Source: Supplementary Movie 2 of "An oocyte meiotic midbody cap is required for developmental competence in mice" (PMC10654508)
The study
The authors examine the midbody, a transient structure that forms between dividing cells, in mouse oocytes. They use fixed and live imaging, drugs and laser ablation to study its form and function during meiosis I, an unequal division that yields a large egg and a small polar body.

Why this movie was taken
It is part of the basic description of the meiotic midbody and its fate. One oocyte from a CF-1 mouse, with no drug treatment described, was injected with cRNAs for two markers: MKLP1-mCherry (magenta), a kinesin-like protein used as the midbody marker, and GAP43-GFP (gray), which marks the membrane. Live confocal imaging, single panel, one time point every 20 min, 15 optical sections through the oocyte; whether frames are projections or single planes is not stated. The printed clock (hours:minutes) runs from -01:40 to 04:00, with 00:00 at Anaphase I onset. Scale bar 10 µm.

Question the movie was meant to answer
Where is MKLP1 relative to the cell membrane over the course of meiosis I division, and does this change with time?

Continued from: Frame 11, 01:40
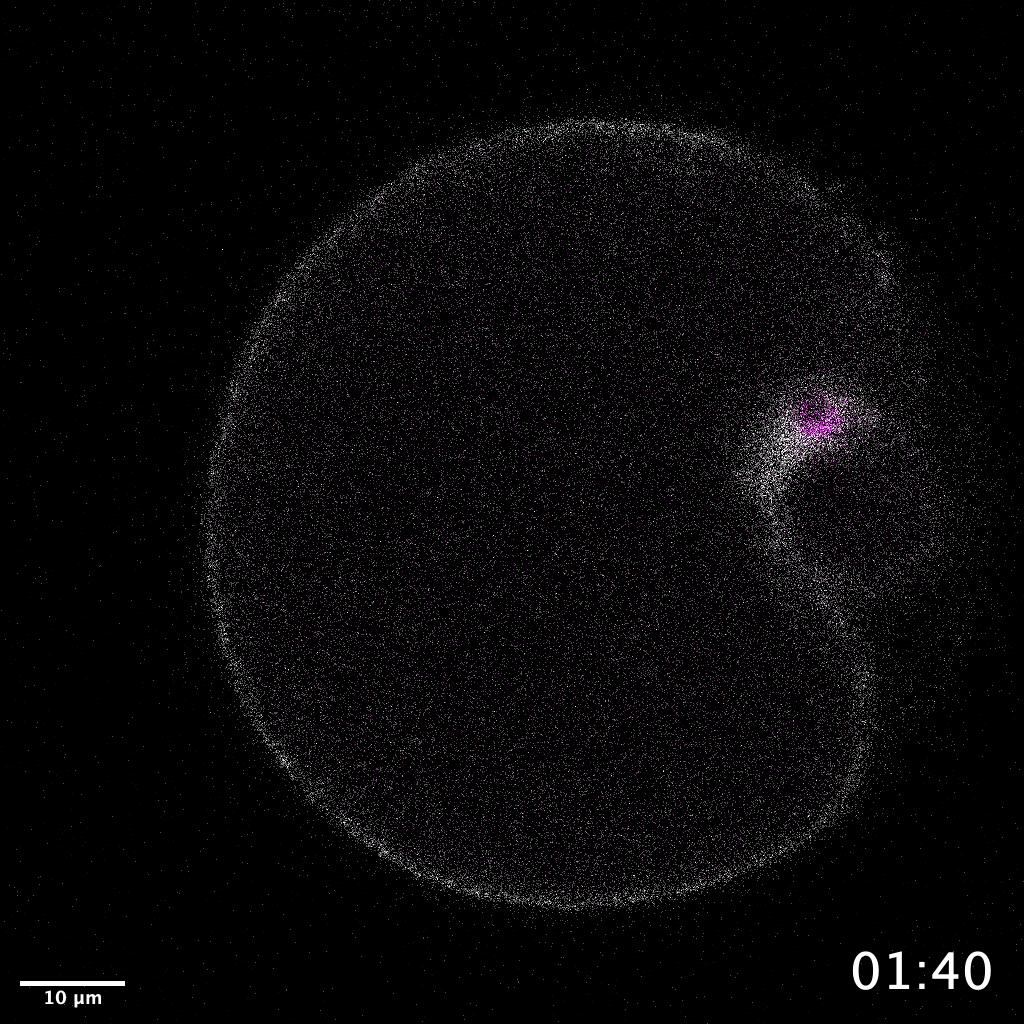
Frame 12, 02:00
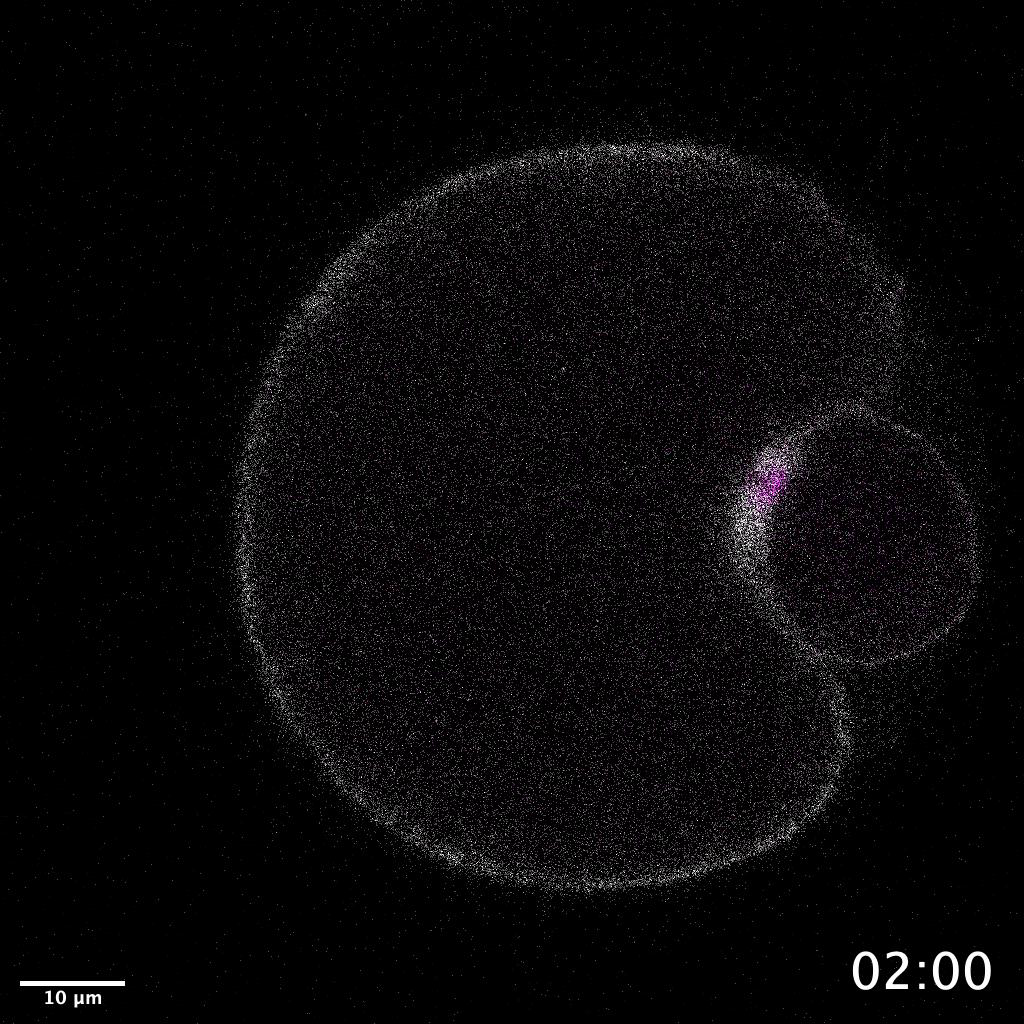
The polar body has settled into the egg's pocket, carrying the midbody from the pocket's margin into the interface between the two cells. MKLP1 has moved about 8 µm deeper and now lies within the thick GAP43 seam, with membrane signal at both ends and on its egg side. Its profile has changed from a roughly 5 µm cup to a narrow patch about 6 by 3 µm, aligned with the seam. A tilted disc or cup turning edge-on could explain this, though pressure between the cells might also flatten it. The hollow centre is no longer resolved, so its polarity is harder to judge.

GAP43 now outlines the whole polar body, about 21 by 25 µm. The 15 µm profile at 01:40 was therefore probably an off-centre section, not its true size. The egg profile is smaller and shifted, so reorientation probably contributes alongside local cortical deformation.

The polar body also contains a faint, diffuse MKLP1 pool about twice as strong as in egg cytoplasm at the same distance from the midbody, while the weak interior GAP43 signal is about equal in the two cells. MKLP1 on inherited spindle microtubules, or limited exchange through the bridge, could explain it. The midbody itself persists, but neither this pool nor a continuous-looking seam can establish abscission.

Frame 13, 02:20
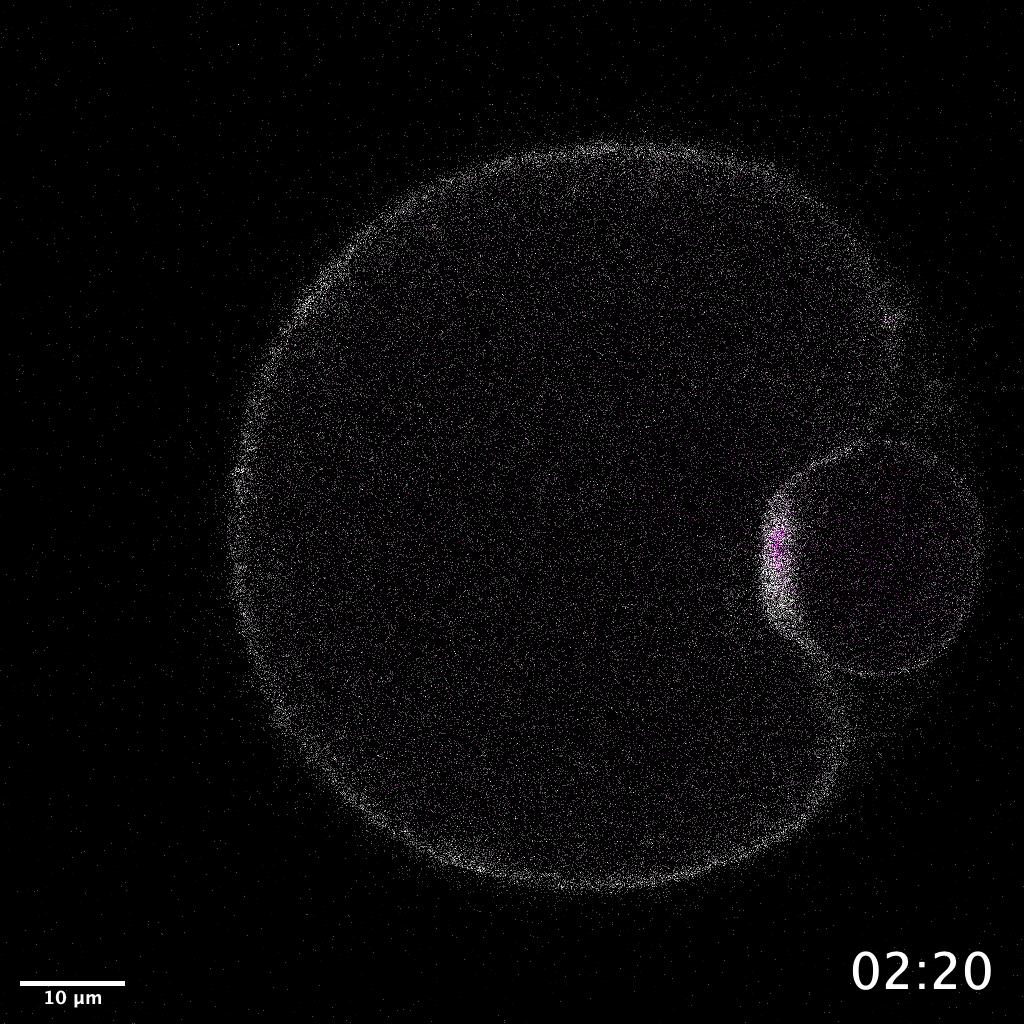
The midbody is now sandwiched within the egg–polar body interface, and that interface is straightening around it. MKLP1 has moved about 6 µm along the boundary, while the polar body's centre has shifted only 2–3 µm and the far egg cortex hardly at all. The two cells have therefore probably turned relative to each other, or the optical section now cuts their contact differently, bringing the midbody nearer the middle of the polar body's egg-facing side.

MKLP1 has thinned from about 3 to 2 µm but remains 5–6 µm long, with GAP43 now on both its egg and polar body faces. A disc seen more nearly edge-on fits this well, though compression is still possible. Its dimmer signal may also mean some centralspindlin is leaving.

GAP43 has gathered into a brighter, flatter seam about 14 µm long, extending well beyond MKLP1. It probably combines tightly apposed membranes with folds or vesicles near the bridge. Membrane beside the midbody does not show that the bridge has been cut.

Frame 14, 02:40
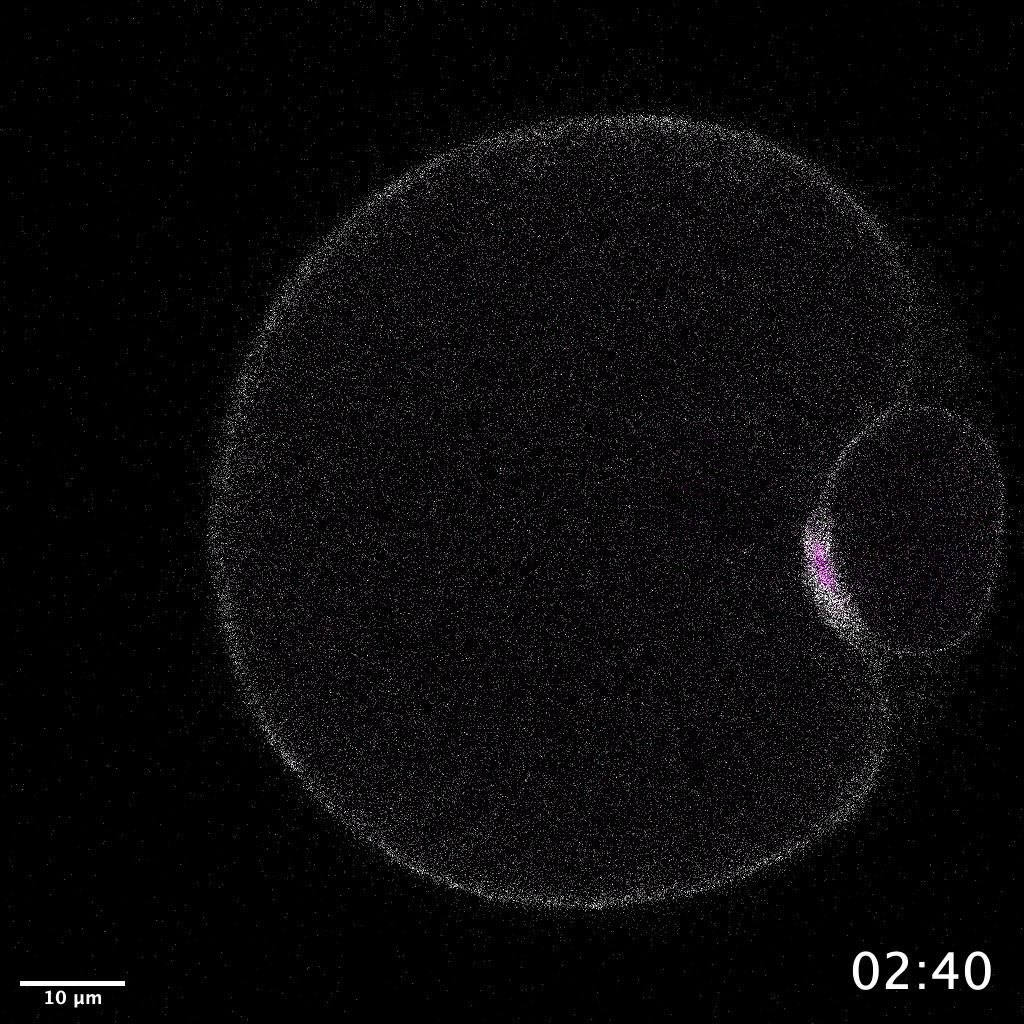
The midbody is holding its size inside the egg–polar body contact while the two cells shift around it. The polar body has moved about 4 to 5 µm outward and along the egg, and MKLP1 has travelled with it. MKLP1 has also moved roughly 5 µm along the interface, away from the middle of the egg-facing side, so the centring seen at 02:20 was not a lasting position. The egg profile has widened from about 71 to 75 µm and the polar body is now oval, so a changed optical section probably contributes alongside real turning and pressure from the zona.

MKLP1 is a sharper streak, about 5 by 2 µm. Its signal has recovered by about a quarter, so focus explains part of the earlier dimming, but it is still less than a third of the 01:20 level. An edge-on disc in a thin section would look weaker, and gradual loss of centralspindlin remains possible. MKLP1 now lies nearer the polar body face of the GAP43 seam, with thicker membrane signal on the egg side. That could be folded membrane or vesicles enclosing the midbody unevenly, but it does not reveal whether the bridge is cut.

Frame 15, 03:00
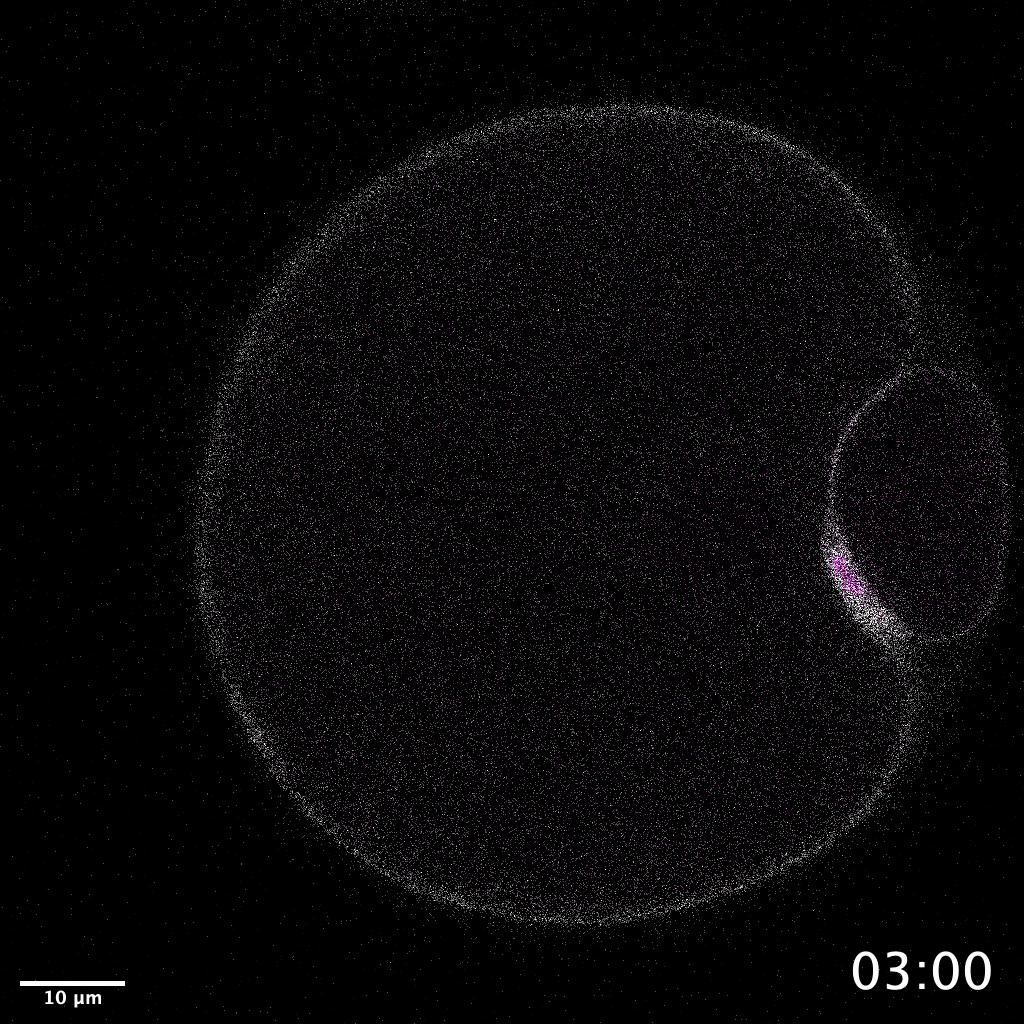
The midbody persists as a stable structure between egg and polar body while the cells around it keep adjusting. MKLP1 remains a streak of about 5 by 2 µm, so three hours after anaphase onset centralspindlin shows no obvious dispersal. Along the contact, MKLP1 has shifted about 3 µm toward the nearer pocket margin as the polar body slid 2–3 µm the other way, so the two cells probably turned slightly against each other. The polar body profile has lengthened to about 26 by 17 µm, and the egg lip beside it bulges further. Pressure from the egg and zona could do this, but the egg profile is also larger, so the section has probably changed too.

GAP43 still encloses MKLP1 and continues toward that margin, while the rest of the egg–polar body contact is a thin, dimmer line. Simple apposition, which I stressed earlier, therefore cannot explain the bright seam; extra folds or vesicles near the bridge, or obliquely cut membrane, are more likely. Abscission remains unreadable.

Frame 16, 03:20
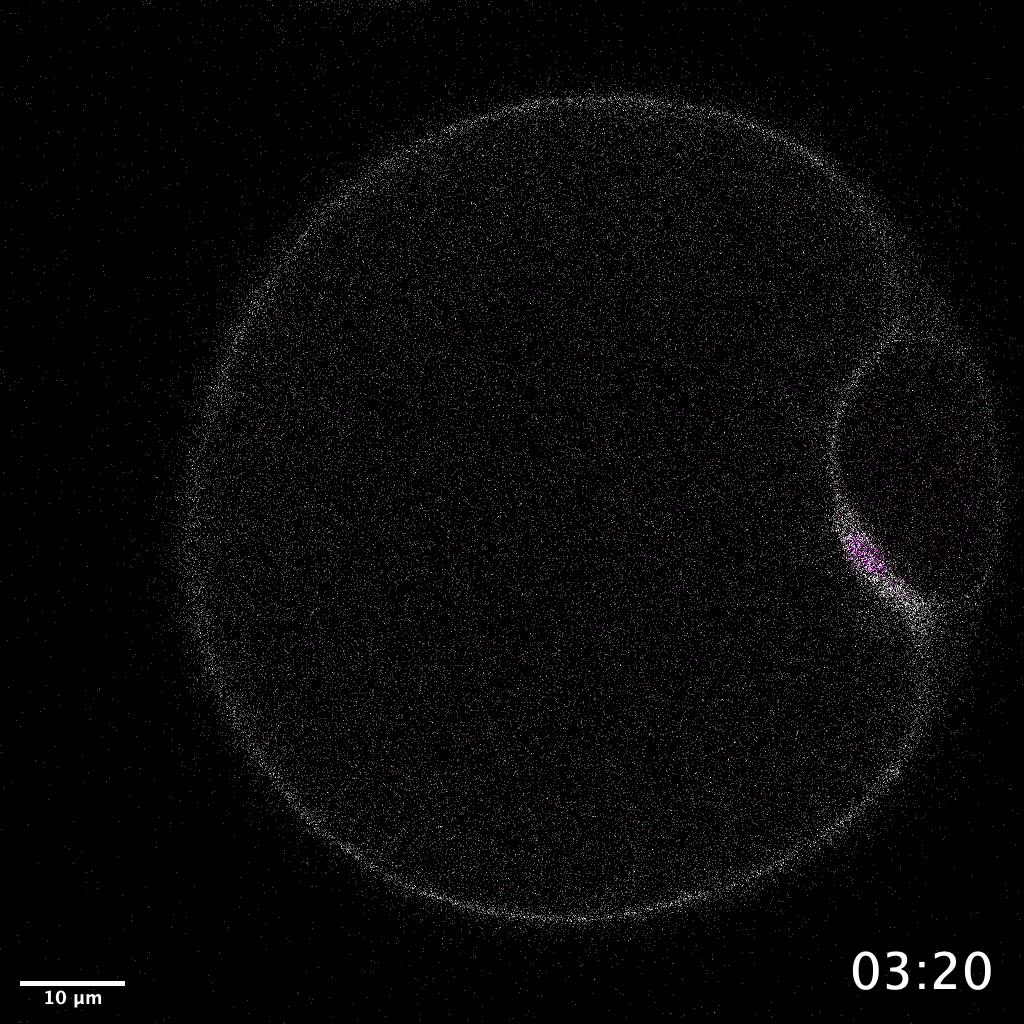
The midbody remains intact between egg and polar body, and its part of the contact is being pulled straighter as the pocket reshapes. MKLP1 and the polar body have both moved 2.5–3 µm, but in slightly different directions. MKLP1 stays about 8 µm from the nearer pocket margin, where the egg lip has pushed outward a little. The midbody is therefore probably moving with the local egg cortex while the polar body turns slightly against it.

MKLP1 is still about 5 µm long but looks slightly broader, nearer 2.5–3 µm, and dimmer, with GAP43 signal mixed through it. Early loss of centralspindlin is possible, but the egg and polar body outlines are also softer, so focus or tilt is the simpler reading.

GAP43 still encloses MKLP1 and continues as a tapering seam to the margin, so the local membrane enrichment persists while the rest of the contact stays thin. Nothing here shows the midbody being released or cut.

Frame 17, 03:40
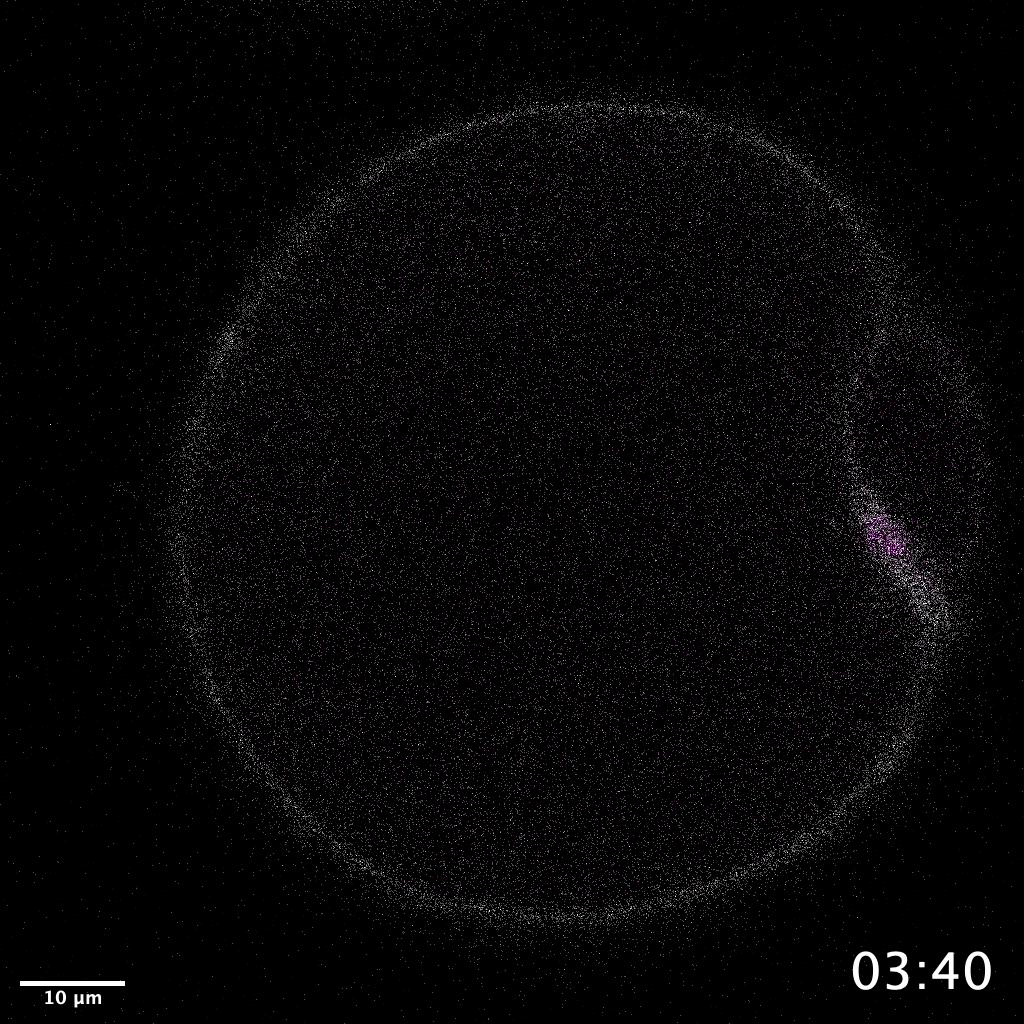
The midbody is still lodged between egg and polar body at 3 h 40 min, with no sign that it has been released or dismantled. MKLP1 has moved about 2.5 µm outward as the pocket floor around it became shallower, yet it stays 8–9 µm from the nearer pocket margin. This supports the idea that the midbody travels with the local egg cortex. Its profile is slightly stouter, about 5 by 3 µm, probably because the disc or cup has tilted.

The polar body profile has narrowed from about 15 to 12 µm, with membrane drawing in on both its egg-facing and outer sides. Its GAP43 outline is also fainter, so a section farther from its centre explains this better than shrinkage, though egg pressure could contribute. The midbody's own MKLP1 signal has not fallen over this step, even though the faint signal in the egg cytoplasm has, so nothing here points to further loss of centralspindlin. GAP43 still flanks MKLP1 and extends to the margin as a more diffuse seam, so its local membrane association persists while abscission stays unresolved.

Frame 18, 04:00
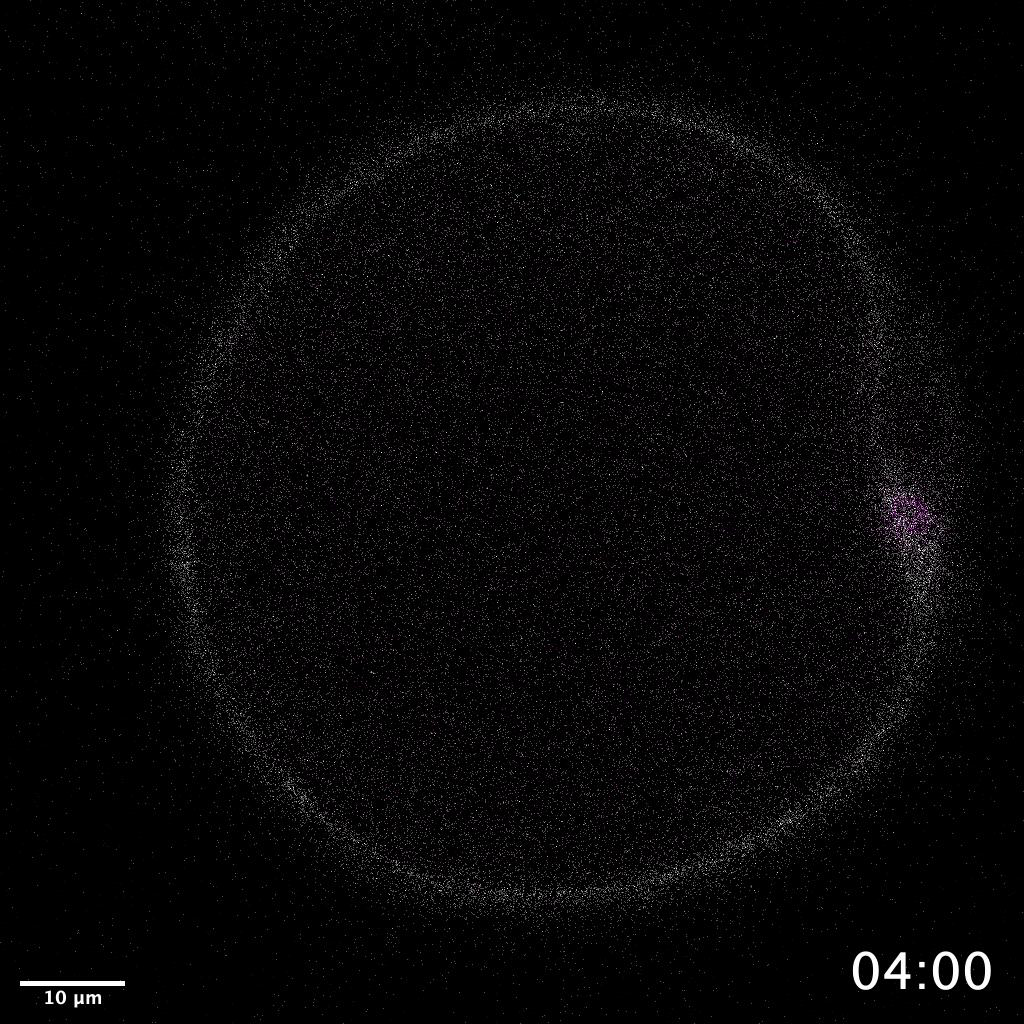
The midbody persists to the end of the movie, four hours after anaphase onset, and has turned to reveal a ring. MKLP1 has changed from a streak of about 5 by 3 µm to a rounded profile about 4.5 µm across, with a bright rim around a dim centre. This recovers the hollow form seen at 01:20, so the thin streak was probably a ring or cup viewed edge-on rather than permanently crushed between the cells.

The midbody has moved about 3 µm outward and along the egg as the pocket floor became nearly straight. The polar body profile is now faint and only 7–8 µm wide, so the section probably passes near its edge; true flattening of the pocket may contribute.

GAP43 remains diffusely enriched around MKLP1 and along the adjoining egg surface. Across division, MKLP1 has therefore gone from a band beneath the membrane, to spanning the furrow, to a membrane-flanked structure between egg and polar body. Neither its release nor abscission is visible.

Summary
Meiosis I splits the oocyte very unequally, so the bridge between egg and polar body must be built and narrowed beside the cortex. Before anaphase GAP43 outlined one undivided cell, and MKLP1 formed only a faint elongated cloud, probably marking the spindle, which by -00:20 lay closer to the future polar body site. At 00:00, MKLP1 gathered in a central-spindle band about 14 µm long beneath a bulging membrane. By 00:20, furrow ingression had carved out a polar body and the band had shortened to 10 µm. MKLP1 then compacted to 6.5 µm at 00:40 and about 5 µm at 01:00, probably as the contractile ring squeezed microtubule bundles that centralspindlin crosslinks. Its brightest edge faced the polar body, and its signal peaked at 01:20. From 01:20 to 02:00, the polar body settled into a pocket in the egg, carrying the midbody into the interface. MKLP1 fell to about a quarter of its peak by 02:20, then held roughly steady to 04:00, appearing as a streak and finally as a rounded, probably ring-shaped profile. Tilt, focus and bleaching may explain the fall, and some loss is possible. Abscission was never readable.

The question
MKLP1's relation to the membrane does change. Before anaphase (-01:40, -00:40) it is at most a faint cloud deep to the cortex. It forms a band about 15 µm beneath the membrane cap at 00:00, then fills the gap between the furrow edges at 00:20 and 00:40, with its bright edge bowed toward the polar body. GAP43 wraps closely around it at 01:20, and MKLP1 stays within or beside the membrane seam between the two cells from 02:00 to 04:00. The movie answers the broad sequence clearly but the fine arrangement only partly. The egg profile shrinks and recovers as cells turn, which suggests single sections rather than projections. One oocyte, 20 min intervals and shifting focus leave it unclear whether membrane seals, encloses or merely overlaps MKLP1.

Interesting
First, MKLP1 forms a crescent facing the polar body (00:40 to 01:40), and from 02:00 a faint MKLP1 pool is about twice as strong in the polar body as in the egg. A review describes a centralspindlin cap in mouse oocytes that limits exchange between the two cells (PMC13689505). I am fairly confident of the asymmetry, but this movie does not test the barrier, and spindle remnants could also explain the pool. Super-resolution imaging, and photoactivated tracers across the bridge with and without cap ablation, would test it.

Second, GAP43 is enriched beside MKLP1 while the rest of the contact is thin (03:00), and remains mostly on one side at 04:00. Folded membrane or vesicles could supply material for closing or sealing the bridge. Confidence is moderate for the enrichment and low for its cause. Electron microscopy and Rab11 or exocyst imaging would help.

Third, the midbody stops compacting near 5 µm, wider than the roughly 1.4 µm rings measured in somatic midbodies (PMC4901327), and persists for hours. This may mean slow or delayed abscission. The plateau is fairly secure, although MKLP1 width is not bridge width. Imaging tubulin and ESCRT-III, with tracer exchange to time closure, would test this.

